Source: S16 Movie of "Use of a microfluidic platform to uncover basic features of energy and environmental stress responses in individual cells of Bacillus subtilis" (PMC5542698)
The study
The authors grow Bacillus subtilis in a microfluidic device with constant medium flow, add a defined stressor, and follow single-cell lineages for many generations to study activation of the general stress sigma factor σB. Environmental stress is sensed by stressosomes containing RsbR proteins, of which there are four paralogs (RsbRA to RsbRD) besides the blue-light sensor YtvA.

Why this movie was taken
It shows strain MTC1765, which has RsbRC as its only RsbR (rsbRA, rsbRB, rsbRD and ytvA deleted; cells are immotile), switched to medium with 1% ethanol, the lowest dose used. GFP channel, greyscale: the PrsbV-mNeonGreen reporter, brighter when σB is more active. Cells sit in vertical side channels, mother cells at the bottom, feeding/waste channel towards the top. One frame every 10 min, about 37 °C; clock in hours:minutes, 00:00 to 25:40. The "+1% ethanol" label marks its introduction. No scale bar.

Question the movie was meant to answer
How does reporter brightness behave before and after 1% ethanol, over time and from cell to cell?

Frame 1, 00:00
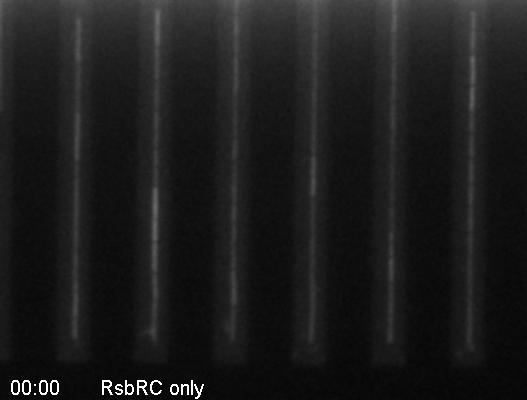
Unstressed *B. subtilis* cells are holding σB activity low here, before ethanol arrives. Each side channel holds a single file of rod-shaped cells. The mother at the closed end stays put, while growth and division push its descendants toward the feeding channel, so neighbours in a file are usually close relatives.

From other work, RsbR and RsbS build the stressosome, which holds the kinase RsbT. Stress releases RsbT to activate the phosphatase RsbU; RsbU dephosphorylates RsbV, which then draws the anti-sigma factor RsbW off σB. Freed σB transcribes its own operon from PrsbV, the promoter driving mNeonGreen here. Because the fluorescent protein is probably stable and lost mainly by dilution through growth, brightness reflects recent σB history rather than instantaneous activity. With RsbRC as the only RsbR, the experiment asks how this paralog alone shapes the size, timing and uniformity of the response to mild ethanol.

The files are filled and reporter signal is dim throughout, yet not uniform: short stretches, roughly one to a few cells long, are modestly brighter in several channels, most clearly midway along the second complete file. These cells may carry mNeonGreen from a small, spontaneous σB pulse shared by sisters, though one frame cannot show whether they are rising or fading.

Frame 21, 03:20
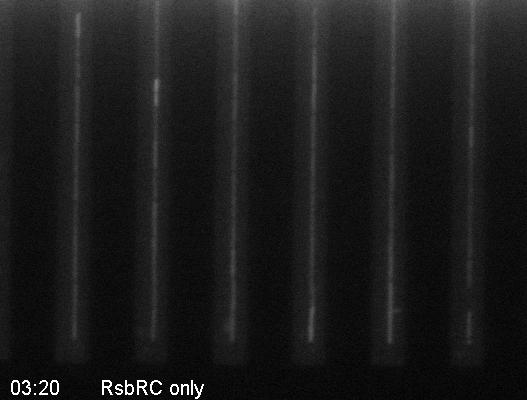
Without ethanol, σB stays close to its off state, with brief, weak excursions in single lineages that growth soon erases. The bright stretch in the second file at 00:00 was leaving: within half an hour it had been pushed toward the channel mouth, and what remained was faint. The first file's mother pulsed around 00:30 and the second file's by about 02:10. By 02:50 a longer, dimmer stretch reached up from the second file's closed end, and by 03:20 the mother was back at baseline. This is what a short burst of PrsbV transcription would give, with mNeonGreen then shared among descendants and diluted over a few fast divisions.

The sixth file is losing cells at its closed end. Its lowest cells brightened modestly at 02:00, dimmed, and had vanished by 02:30; the cells above refilled the space within ten minutes, then a second gap opened by 03:10. Lysis is likely, and no ethanol is involved.

Now the lowest cell of the fourth file is modestly brighter, as is a short cell near the mouth of the second, while most neighbours stay dim. The timing differs between channels, so the trigger is probably internal noise, perhaps in RsbT release or RsbW–RsbV balance, rather than a shared change in medium. This uncoordinated flicker is the baseline against which the ethanol response must be judged.

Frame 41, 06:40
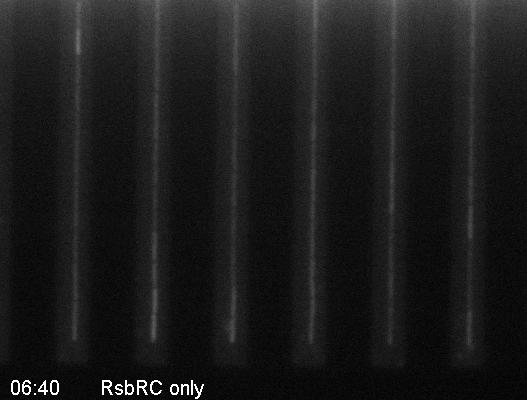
ΣB is still in its unstressed regime, with no ethanol label yet and no shared rise across files. Weak excursions keep starting and decaying in separate lineages. The fourth file's bright lowest cell had nearly merged with its neighbours by 03:50; cells at that closed end brightened modestly again around 06:10 and are already fading. The second file's mother lineage was brighter at 03:50, dim by 04:30, and is now brighter again, with a fainter stretch of probable descendants above it. A lineage can therefore return to baseline and pulse again, which argues against a stable high-σB state. Growth probably dilutes each pulse's mNeonGreen within a generation or two.

In the sixth file, the cell left at the closed end lost its signal between 03:20 and 03:30, leaving a small remnant and merging with the gap already above it. It probably lysed, though fluorescence alone cannot prove death. The surviving cells became the lowest of the file, brightened modestly by 05:00, and their lineage has since grown back into the vacancy, reaching the closed end by about 05:40.

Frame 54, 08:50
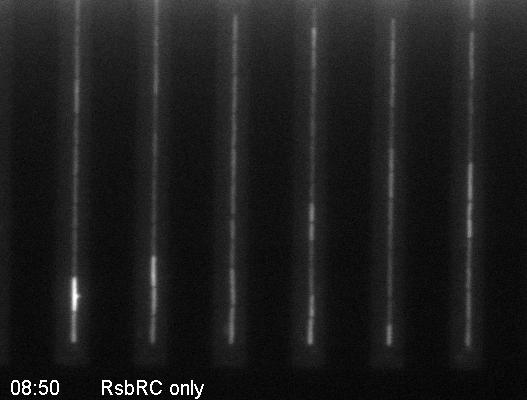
ΣB output is now rising together in all six files, a departure from the isolated flickers seen so far. Until 08:30 the old pattern held: the second file's pulse faded as its lineage grew, and the sixth file's mother peaked near 07:00 before dimming as her signal spread upward. At 08:40 every file brightened at once, and by 08:50 the typical cell is about 75% brighter than its unstressed level. The cells image no more sharply than before, so focus does not explain the rise. It is unequal: a cell just above the mother in the first file far outshines its relatives, having been dim 20 minutes earlier, so inherited mNeonGreen cannot explain it. That cell carries a small side bulge, perhaps a wall defect adding local stress.

Growth faltered at the same moment. Between 08:30 and 08:40 the files lengthened by only about 24%, against about 32% per ten minutes before, and most have recovered to near 30% since.

A dip in growth together with a rise in σB across separate channels points to a shared trigger in the medium. The ethanol label has not appeared, so either ethanol is arriving ahead of it or changing the medium supply disturbed the cells; in later work from this laboratory, switched medium took about 50 minutes to reach the cells (PMC9765535). RsbT release probably crosses an effective threshold strongly in only some cells.

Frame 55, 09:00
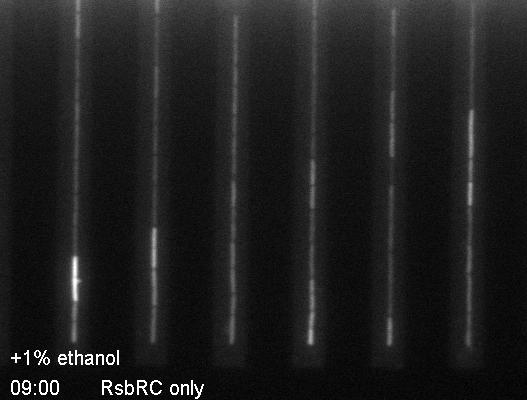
The cells meet the ethanol label while already in a shared σB pulse, which is now levelling off. Typical reporter brightness has risen only slightly since 08:50 and stands about 80% above its unstressed level; the fourth and sixth files gained most, while the fifth dimmed. Growth has recovered from its dip. The bright cell above the first file's mother lengthened by about a third in ten minutes and still shines strongly, and marked stretches in the second, fourth and sixth files elongated by a similar fraction. That implies a doubling time near 25 minutes, so 1% ethanol is not yet measurably slowing growth.

Most cells keep the brightness rank they had at 08:50. The second file's stretch is slightly dimmer as it elongates, as expected if dilution outpaces synthesis, while the fourth file's mother is brighter.

A signal has to pass from RsbRC stressosomes through RsbT to PrsbV transcription and mNeonGreen maturation, so the brightness seen now must reflect events before 09:00. The label therefore does not mark the start of the rise. Ethanol may have reached the cells early, or the medium change itself may have set off σB; these frames cannot separate the two.

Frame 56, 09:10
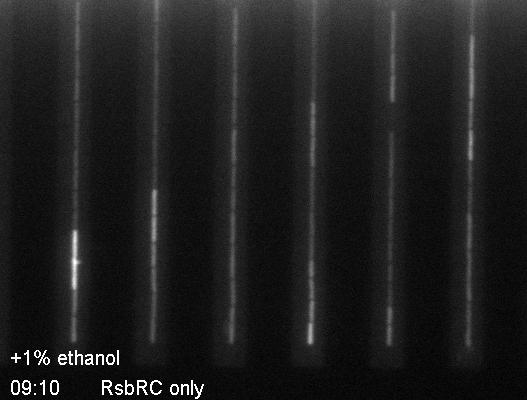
The shared σB pulse has just passed its peak, and growth is beginning to dominate the reporter signal. Typical brightness is slightly below its 09:00 level but still nearly 80% above the unstressed level. Bright stretches in the first, second, fourth and sixth files each lengthened by about 30%, a doubling time near 25 minutes. The first two also dimmed somewhat, as expected if mNeonGreen is being diluted faster than PrsbV replaces it.

The fourth file's mother is the exception. She has brightened a little further and now stands clearly above the cell just above her, probably her sister. Equal inheritance would not separate them, so she is probably making new reporter. The trigger was shared, but the size and duration of the response evidently differ from cell to cell.

In the upper fifth file, a cell already dim at 09:00 lost nearly all its signal. Its space did not lengthen while its neighbours grew and were pushed outward, so it probably lysed. Its earlier dimness makes ethanol an uncertain cause.

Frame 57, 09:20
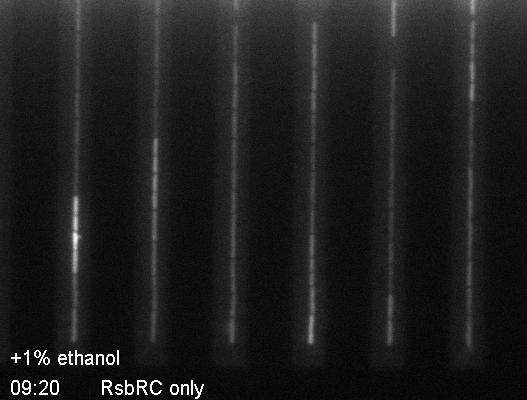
The shared σB pulse is fading: twenty minutes after the ethanol label, growth is diluting reporter faster than PrsbV replaces it. Typical brightness has fallen about 10% from its peak but is still about 65% above the unstressed level. The bright relatives in the first file lengthened together by about 30% and dimmed. The side bulge, present since 08:40, now sits on a short, bright cell marked off between upper and lower relatives, so division has probably confined a wall defect to one cell. The second file's leading stretch and the sixth file's bright cell also elongated by about a third while fading, so 1% ethanol is still not visibly slowing growth.

The fourth file's mother remains brighter than her probable sister, but she lengthened by about 40% and dimmed by roughly a tenth. Pure dilution over that much growth would have dimmed her more, so she is still making reporter, though less than enough to hold her level. Her rise at 09:10 therefore looks like the late crest of the shared pulse, although maturation of reporter made earlier could also contribute.

The dark gap in the fifth file moved toward the mouth with little change in length, supporting the loss of a cell there rather than a dim growing one.

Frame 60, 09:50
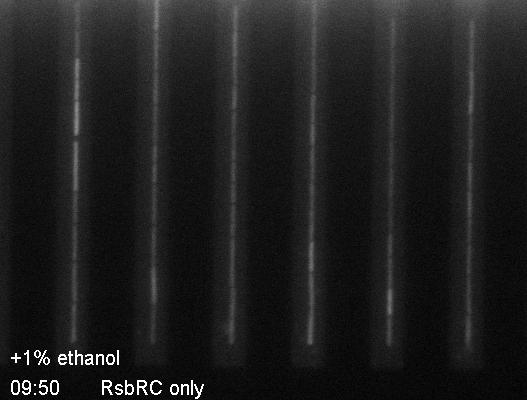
The shared σB pulse has decayed, but not to where it began. Typical brightness fell until 09:30 and has since held about 50% above the unstressed level, although cells kept doubling about every 26 minutes. Dilution alone would nearly have halved the excess in those 20 minutes, so reporter is being replaced faster than before. Low, continuing σB activity under ethanol could do this, though a general effect of ethanol on cell fluorescence is also possible. The fifth file is nearly back to baseline.

Bright lineages in the first, second and sixth files have faded as they grew or moved toward the mouth, and the fourth file's mother has sunk nearly to her neighbours' level. The first file's surviving bright cells lengthened by about 25–35% per ten minutes. The bulged cell between them lost its signal by 09:30 without elongating, then the gap closed as the cells below grew. It probably lysed where its envelope was failing; ethanol is an uncertain cause, as the bulge and other losses came before the label.

New output is confined to single lineages. A cell near the fifth file's closed end stood out by 09:40 and stays bright despite lengthening by about a third, so it is making reporter; a stretch low in the second file rose more weakly.

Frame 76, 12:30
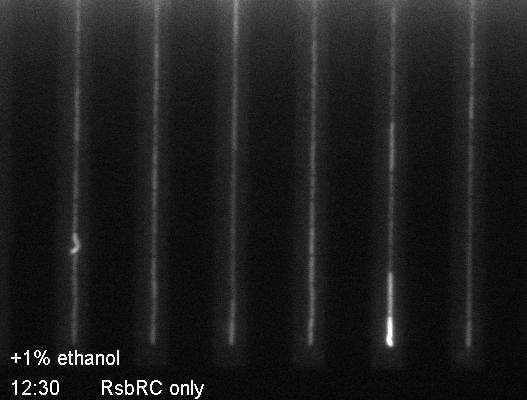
ΣB output in most cells stays low but above its unstressed level three and a half hours into 1% ethanol, while one lineage has now fired very strongly. The earlier bright cells had been diluted or pushed out by 10:40. The fourth file's mother pulsed at 11:30–11:40, and by 12:30 she has partly faded while a long stretch of her probable descendants carries the diluted signal upward.

The fifth file's mother, dim at 11:50, was nearly twice as bright ten minutes later. By 12:30 her lineage had roughly doubled in length yet become far brighter, so PrsbV output is outrunning dilution. The cell at the closed end now greatly outshines the one just above, probably her sister, so σB activity diverged after division. This could be stochastic RsbT release under ethanol or damage confined to that cell; one lineage cannot decide. Only the first file's bulged cell at 08:50–09:10 came close, and both saturate the display, so the two peaks cannot be ranked.

In the first file, a bright cell has buckled while the cells below carried it outward by growing. It probably has a wall defect or is dying, so its brightness may partly come from its folded shape.

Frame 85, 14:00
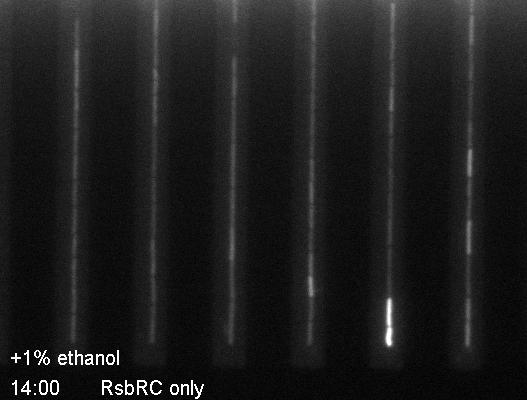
Five hours into 1% ethanol, the strongest σB response is still confined to the fifth file's mother, and she has nearly stopped growing. Between 12:30 and 14:00 she lengthened only about 1.5-fold, mostly early on, and from about 13:20 a division boundary seems to split her column in two. Her probable sister's lineage doubled about every 25 minutes and faded as it was pushed outward. Ethanol in the medium therefore cannot alone explain the mother's arrest; she probably carries local damage, perhaps at her bent pole. Her brightness also needs care: slow dilution lets stable mNeonGreen accumulate, and the signal saturates the display, so it cannot tell how strongly PrsbV is firing now.

The first file's buckled cell came apart. By 12:40 its lower part had lost all signal, probably by lysis, while the upper part straightened and survived. That part then lengthened about 2.5-fold in 30 minutes as it was carried to the mouth, so buckling did not doom the whole cell.

Elsewhere pulses remain weak and unsynchronized. The third file's mother pulsed near 12:40, and the second file's low pulse, visible at 13:00, had been largely diluted by 13:40. By 14:00 one cell in the fourth file and two in the sixth, separated by dimmer cells, had risen within about 20 minutes.

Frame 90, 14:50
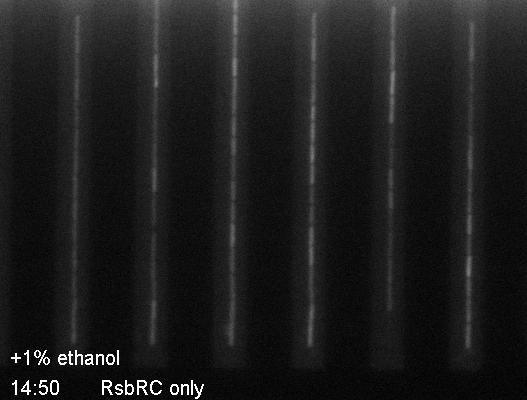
The one strong σB responder has now been lost, probably by lysis, so its signal did not end by σB switching off. The fifth file's mother column stayed intensely bright and nearly unchanged in length until 14:40, then lost all its signal by 14:50. Dilution cannot erase stable mNeonGreen that fast, and the cells above still fill the channel, making escape past them unlikely. They have begun to extend into the vacancy. This supports my guess of local damage, with strong PrsbV output probably accompanying a failing cell. Both halves vanished together, so the boundary I read as division may have been an incomplete septum or a bend, although two damaged sisters could also fail within ten minutes.

Elsewhere, weak pulses keep turning over. The fourth file's bright cell produced a stretch about three times as long by 14:40, fading as it grew, which is still a doubling time near 25 minutes in ethanol. A lower sixth-file cell brightened between 14:40 and 14:50, again without synchrony across files.

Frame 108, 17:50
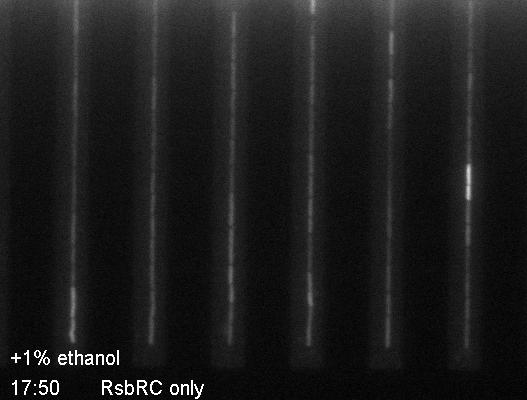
Almost nine hours into 1% ethanol, σB still fires lineage by lineage, and a strong burst has now arisen in cells that are growing. In the sixth file, two bright cells, probably sisters, far outshine their relatives. Expansion of the column below suggests they came from the upper part of a stretch that was only modestly bright at 17:20, whose lower part stayed modest. PrsbV output therefore rose sharply within 30 minutes, faster than growth diluted mNeonGreen, so strong output does not require the arrest seen in the fifth file's mother. Close relatives sharing the same medium diverged, which suggests stochastic RsbT release or amplification through σB's own operon.

The first file's mother lineage nearly doubled in length after 17:20 without dimming, so it too is making reporter. In contrast, the second file's bright cell at 16:20 had doubled in length and dimmed by 16:50.

Fifth-file survivors had refilled the vacancy by 15:50, so growth remains vigorous in ethanol.

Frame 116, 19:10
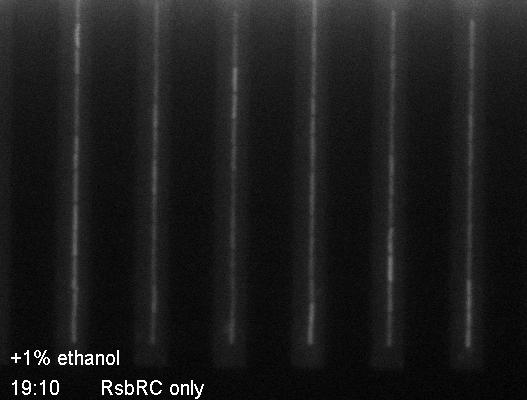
ΣB is again firing in short, local pulses ten hours into 1% ethanol, and the strong burst in the sixth file is being resolved by growth. Its two bright cells lengthened by about a third between 17:50 and 18:00 and again by 18:10, dimming by roughly 15% each time, before they left at the mouth. Dilution alone would have dimmed them by about a quarter at each step, so PrsbV was still active but no longer keeping pace. Strongly reporting cells can therefore grow at the usual rate.

The first file's mother lineage shows the decay directly: its stretch grew about 3.6-fold by 18:40 while fading, as expected when dilution outpaces synthesis.

New pulses then arose elsewhere. By 19:00 cells low in the fifth file and at the sixth file's closed end had risen from near baseline; the fifth-file cells kept their brightness to 19:10 while elongating, so PrsbV is still being transcribed there. A third-file stretch also stands out by 19:10, unlike its dim file ten minutes earlier. The scattered timing still favours cell-autonomous triggering, probably noisy RsbT release.

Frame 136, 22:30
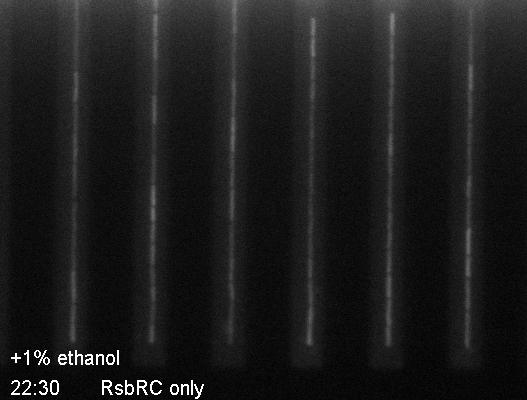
ΣB is still firing in discrete, lineage-restricted pulses thirteen and a half hours into 1% ethanol, with no new shared rise. The fifth file's low stretch had lengthened and faded by 19:40 and was gone by 20:20, completing the decay expected once dilution outpaces synthesis. Mothers in the second and third files then brightened around 19:40–20:20, while the fourth to sixth files were mostly dim; a mid-file gap in the sixth at 20:30 marks another probable lysis.

The sharpest event came in the sixth file, whose mother was near baseline at 20:50 but the brightest in the field by 21:10. By 22:00 a longer, dimmer stretch had spread up from her, as expected if her descendants shared and diluted mNeonGreen. She did not survive. The cell just above her was lost by 22:10, and between 22:10 and 22:20 the still-bright mother vanished too, probably by lysis, while the dimmer column above grew into her place. The cell that stands out at 22:30 is probably one of her descendants, which outlived her.

Mothers in the fourth and fifth files also brightened by 22:00, but more weakly; with so few files, this overlap may be chance. Rapid onset and growth-paced decay still fit noisy RsbT release, perhaps amplified by σB's own operon.

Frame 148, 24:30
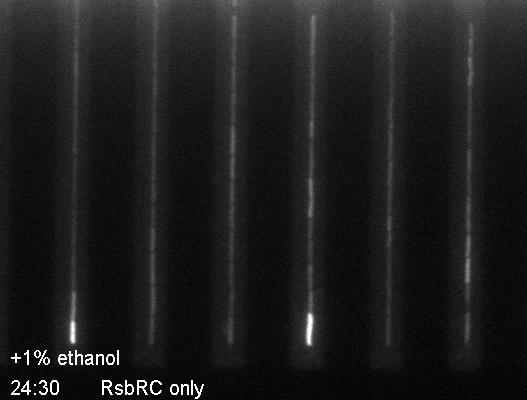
ΣB has fired strongly in two mother cells while most lineages stay near baseline, fifteen and a half hours into 1% ethanol. The fourth file's mother line brightened gradually from about 23:10, then shot up between 24:10 and 24:30 even as she lengthened by nearly half. PrsbV output is thus far outrunning dilution in a growing cell, although she may be growing slightly slower than usual. The first file's mother went from near baseline to intense within 20 minutes, while the cell just above, probably her sister, rose much less. A slow build followed by a steep rise would suit feedback through σB's own operon; the different timing still favours internal noise.

Weaker pulses in the second and fifth files came and faded with growth. The sixth file's cells suffered separate losses: a mid-file gap at 23:10, then vacancies at the closed end at 23:30 and 24:10, probably lysis. Those cells were only modestly bright, so strong σB output need not precede loss.

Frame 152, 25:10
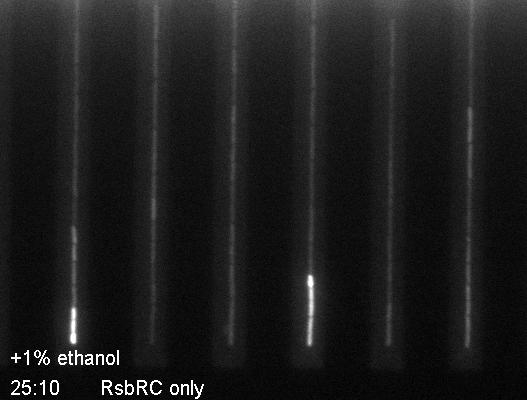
Both strongly responding mothers are still alive and growing 16 hours into 1% ethanol, but their σB bursts are on different courses. The fourth file's mother column lengthened about 2.2-fold in 40 minutes, slowly at first and then at about 25% per ten minutes. Most of it has dimmed by 25:10, so dilution is probably overtaking PrsbV output. A short segment at its outer end stays intense, perhaps a cell that is growing little and so retains its mNeonGreen.

The first file's mother lengthened only about 1.6-fold and remains intense, while the lineage just above, probably her sister's, grew about 2.8-fold, close to the usual rate. Slow growth therefore accompanies strong σB output here, as cause, consequence or shared sign of damage, and it inflates the signal. The fourth file's recovery shows this state need not end in death.

The sixth file's modestly bright closed-end cell vanished by 24:40, probably by lysis, and its neighbours have since refilled the space. Elsewhere reporter stays near baseline.

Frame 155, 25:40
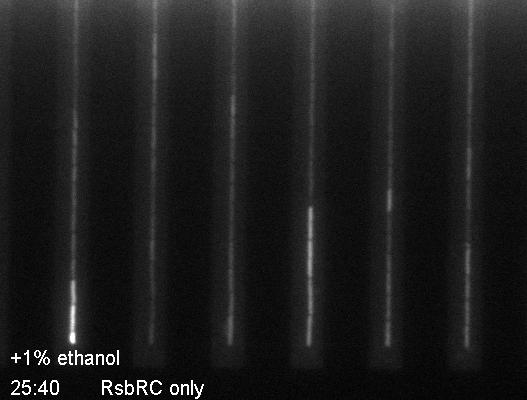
ΣB bursts in both mother lineages are now being resolved by growth, and a small non-growing part of the fourth file has been lost. Its intense outer segment did not lengthen, then disappeared between 25:20 and 25:30, probably by lysis. The cells below grew about 2.4-fold in 30 minutes, a doubling time near 24 minutes, and dimmed as dilution overtook PrsbV output. My earlier remark on recovery therefore needs qualifying: most of the lineage recovered, but one part probably died.

The first file's bright column lengthened about 1.8-fold and faded at its outer end, while a short intense segment at the closed end barely grew. It is probably retaining mNeonGreen, perhaps in a damaged cell or pole.

A cell midway along the fifth file brightened by 25:40, while the second file's pulse was pushed outward and diluted. After nearly 17 hours in 1% ethanol, output is still pulsatile and unsynchronized between files, but it rides on a typical brightness some 35–40% above the unstressed level. In windows of equal length, mothers pulsed about as often after ethanol as before, yet the brightest pulses were much higher, so ethanol appears to raise pulse size more than pulse number.

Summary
In *B. subtilis*, other work shows that stressosomes restrain RsbT. Once released, RsbT activates RsbU, which dephosphorylates RsbV so that it frees σB from RsbW. Here RsbRC is the only RsbR, and PrsbV-mNeonGreen reports recent σB output, set by synthesis against dilution through growth.

Before ethanol (00:00–08:30), σB stayed near baseline, with brief, mostly weak pulses in single lineages. At 08:40 all six files brightened together while growth dipped briefly. Typical brightness peaked near 09:00, when the label appeared, about 80% above baseline, then fell by 09:30 to a raised level that lasted to the end, about 35–50% above baseline. Doubling time lengthened only slightly, from about 25 to 27–28 minutes.

Unsynchronized pulses continued for almost 17 hours. Strong bursts arose in the fifth file's mother at 12:30, sixth-file cells at 17:40 and 21:10, and the first and fourth files' mothers by 24:30. Most bright lineages dimmed as they grew or left the channel. The fifth file's mother nearly stopped growing and vanished at 14:50, and the sixth file's bright mother vanished at 22:20, both probably by lysis. At 25:40 the fourth file's lineage was fading, while the first file's closed end remained intense.

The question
The movie largely answers this. Brightness was low and flickering before 08:30, rose in every file between 08:40 and 09:00, partly decayed, then stayed moderately raised with scattered pulses. Over equal 8.5-hour windows, mothers pulsed about as often in ethanol (13 and at most 18 pulses) as before (13), but the largest pulses were much brighter. Cells differed strongly, even probable sisters (12:30, 24:30). This resembles the repeated, stochastic response reported for RsbRC-only cells in 2% ethanol (PMC9765535).

Limits: the shared rise began 20 minutes before the label, so it may reflect early ethanol or the medium switch itself. The study's 2% and 4% RsbRC movies show far larger, lasting rises, and its vehicle control stays flat. However, cells lacking RsbU also drift up by about 45% in 2% ethanol, so the raised level here need not come from stressosome signalling. Only six files were seen, and the brightest cells saturate the display.

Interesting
1. Probable sisters in the same medium diverged sharply (12:30, 24:30). Noisy RsbT release, amplified by σB's own operon, could explain this. Divergence is fairly certain, the mechanism speculative. Track many sister pairs, then repeat with *rsbV–rsbW–sigB* under an inducible promoter to break feedback.

2. Slow growth accompanied some intense signals (fifth file, 12:30–14:40; first file, 24:30–25:40), but sixth-file cells at 17:50–18:00 grew normally. Damage may trigger σB, or slow dilution may merely concentrate mNeonGreen. The association is moderately sure, causality unknown. Calculate promoter activity corrected for growth, and compare a constitutive reporter and a *sigB* mutant.

3. Single cells lost all signal within about ten minutes, before ethanol (sixth file, 02:30–03:30) and during it (09:30, 14:50, 22:20, 23:10–24:40), and neighbours refilled the space. Some were bright, others modest. Lysis is likely; the cause could be prophage induction, autolysins or wall defects. Use phase contrast with propidium iodide, prophage-cured strains and ethanol-free controls.

